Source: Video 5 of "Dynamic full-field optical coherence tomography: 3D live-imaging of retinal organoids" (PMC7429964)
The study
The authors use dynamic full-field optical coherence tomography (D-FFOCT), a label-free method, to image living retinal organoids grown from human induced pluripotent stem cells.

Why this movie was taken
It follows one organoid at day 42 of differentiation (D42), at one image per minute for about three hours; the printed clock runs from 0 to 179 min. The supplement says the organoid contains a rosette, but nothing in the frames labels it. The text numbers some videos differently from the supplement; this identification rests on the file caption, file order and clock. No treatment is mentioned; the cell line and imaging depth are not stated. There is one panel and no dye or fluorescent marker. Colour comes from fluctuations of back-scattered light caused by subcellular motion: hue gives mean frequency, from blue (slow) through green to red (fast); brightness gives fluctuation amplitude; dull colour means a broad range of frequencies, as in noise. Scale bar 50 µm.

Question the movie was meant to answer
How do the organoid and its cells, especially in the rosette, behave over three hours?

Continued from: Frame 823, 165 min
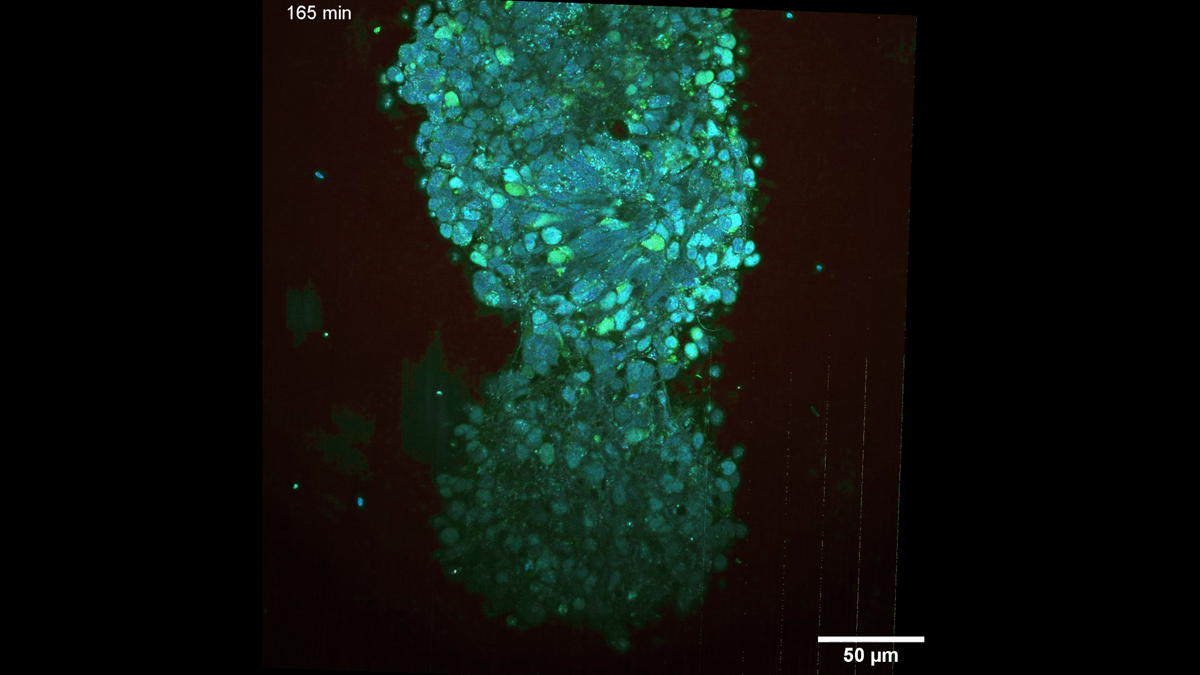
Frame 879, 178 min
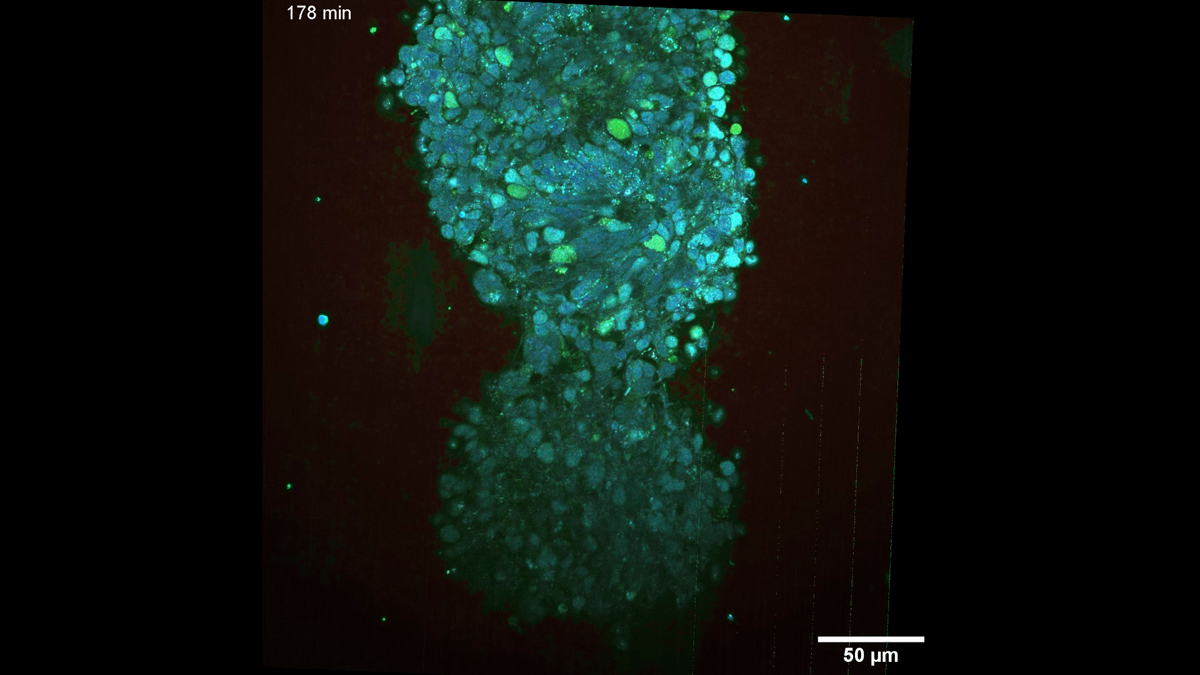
A fast-fluctuating body fills the void outside the rosette's core. A faint body appears against one side of the still dark void at about 167 min, brightens and grows steadily, and by 178 min occupies nearly the whole space as a smooth oval about 12 µm long. Gradual filling while the neighbours stay put suggests a single cell moving into the optical section, perhaps pushing through a gap, or a cell swelling within its own cavity. Its strong internal motion could mark stress. Simple lysis or cell loss is now less likely to be the whole story, since the void may have been the leading part of this process.

At the nearer margin, an elongated fast-fluctuating strip that had lain along the edge contracts between about 163 and 168 min, and a small round body remains in its place. A marginal cell may be retracting and rounding up, perhaps before extrusion.

The rosette still converges, though less crisply. Its signal, the neck's and the far lobe's all fall together, so the fading of many bright cells here probably has a large focus or sensitivity contribution. The compact cell near its centre remains undivided after nearly 90 min.

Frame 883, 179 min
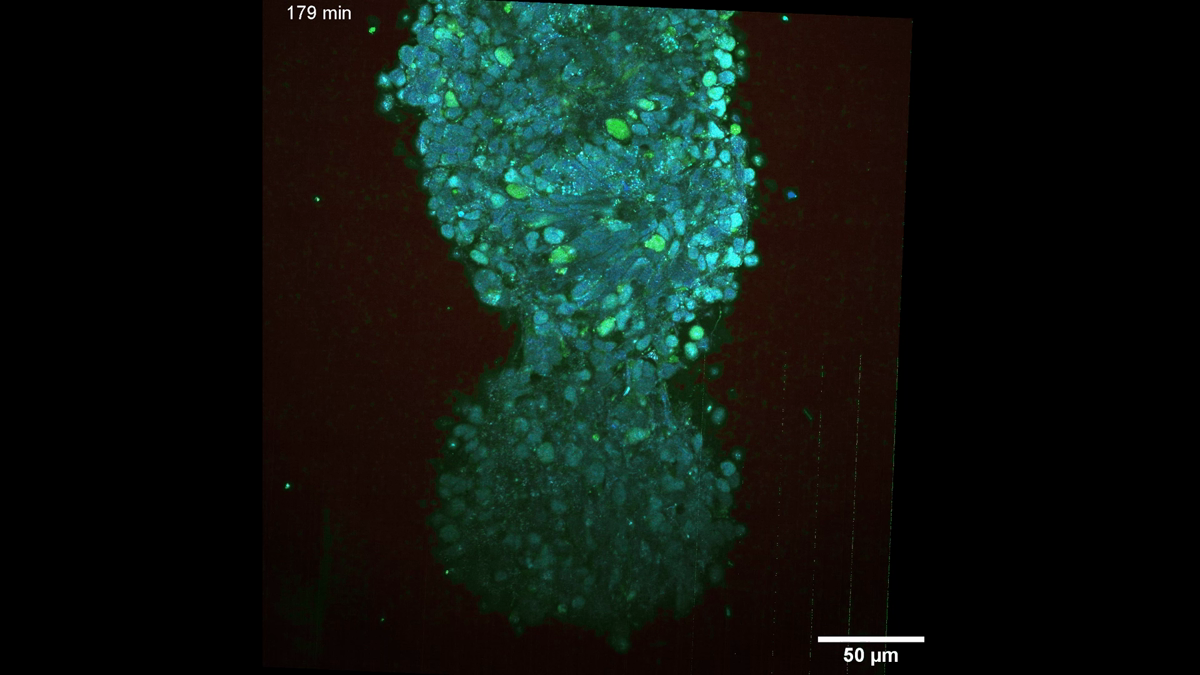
The organoid makes no clear rearrangement in this final minute. The oval, fast-fluctuating cell that filled the void stays whole inside its thin dark rim, so it is a lasting body rather than flicker, though whether it migrated in or swelled in place remains open. The compact cell near the rosette's centre is still undivided after about 90 min, which argues for a sustained altered state, possibly stress, over ordinary mitosis. The pair at the rosette's outer edge looks rounder and smoother again, so its members have not fragmented.

The rosette's slender cells still meet at the same centre, which began as a granule-filled ring and is now dark. Over three hours this movie therefore shows a stable polarised core, probably held by apical junctions, with rapid organelle motion inside cells and change in a few individual cells, mostly around it. I could confirm no division, but one thin optical section would miss many, so this does not show that progenitors stopped cycling.

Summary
The retinal organoid keeps a polarised rosette while less ordered cells around it change. Slender cells converge on one point, displaced by only about 1 µm over three hours, probably anchored by apical junctions as in other neuroepithelia, though no junctions are visible. That point is a granule-filled ring at 0 and 13 min and a dark centre by 77 min, perhaps a small lumen opening or entering focus. Granules, probably mitochondria and vesicles, change every minute inside nearly stationary cells, so intracellular transport far outpaces tissue rearrangement.

Few whole cells fluctuate fast at 0 and 13 min; about a dozen do by 77 and 146 min, mostly around the rosette. Strongly fluctuating cells peak near 143 min, then fade as the whole tissue dims. Several fast cells last over an hour without dividing, making ordinary mitosis unlikely. At the neck, gaps grow from about 45 min, but sudden steps at 55, 119 and 139 min show that their depth varies with focus. A rounded cell in one gap shrinks around an intense core by 74 min and another by 160 min, and an older bright cell flattens to a sliver between 146 and 160 min; all three may be dying. A void that opens between 158 and 159 min is filled by a fast-fluctuating body by 178 min.

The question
The movie answers partly. It clearly shows that the rosette's radial architecture persists for three hours, with active organelles inside largely stationary cells (0, 13, 77, 146 and 179 min), although its order is less crisp at the end. It also shows individual cells changing activity or shape, including the compact cell near the centre (from about 91 min), the lobed cell within the rosette (119 to 146 min), the collapsing cell near the neck (146 to 160 min) and the filling void (167 to 178 min). It does not settle what these cells are doing: I confirmed no division, and death, engulfment and migration remain inferences. In other retinal organoids imaged this way, one progenitor passed from prometaphase to two daughters in 16 min [PMC10539404], so cells unchanged for an hour are poor candidates for mitosis. One optical section with varying focus cannot follow cells through depth, nor show nuclear shuttling.

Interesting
Fast-fluctuating cells accumulate around the rosette between 13 and 77 min and many persist. They may be stressed or be a distinct cell state. A similar rise occurs in the same study's D29 time-lapse, so it is not peculiar to this organoid, and in the D28 time-lapse a fast-fluctuating cell that the authors label as dying breaks up within about 90 min. On a different setup, however, imaging did not raise apoptosis at day 42 [PMC10539404]. I am fairly sure of the increase, though focus affects its size, and unsure of its cause. Imaging a sister organoid only at the start and end, then staining for cleaved caspase-3 and phospho-histone H3, would help separate stress, death and division.

A dark void appears within one minute and becomes occupied by an oval cell-like body between 167 and 178 min. A cell may have migrated in or swollen within its cavity. The filling is clear; the mechanism is uncertain. Rapid three-dimensional stacks with sparse membrane labelling would distinguish them.

Thin strands cross the neck, clear at 77 min and still present at 179 min. They could be neurites linking the lobes, since ganglion-cell axons extend inside such organoids from about day 33 [PMC10539404], or retraction fibres between separating cells. I am confident they exist, but not of their identity. βIII-tubulin staining and live actin imaging would test this.

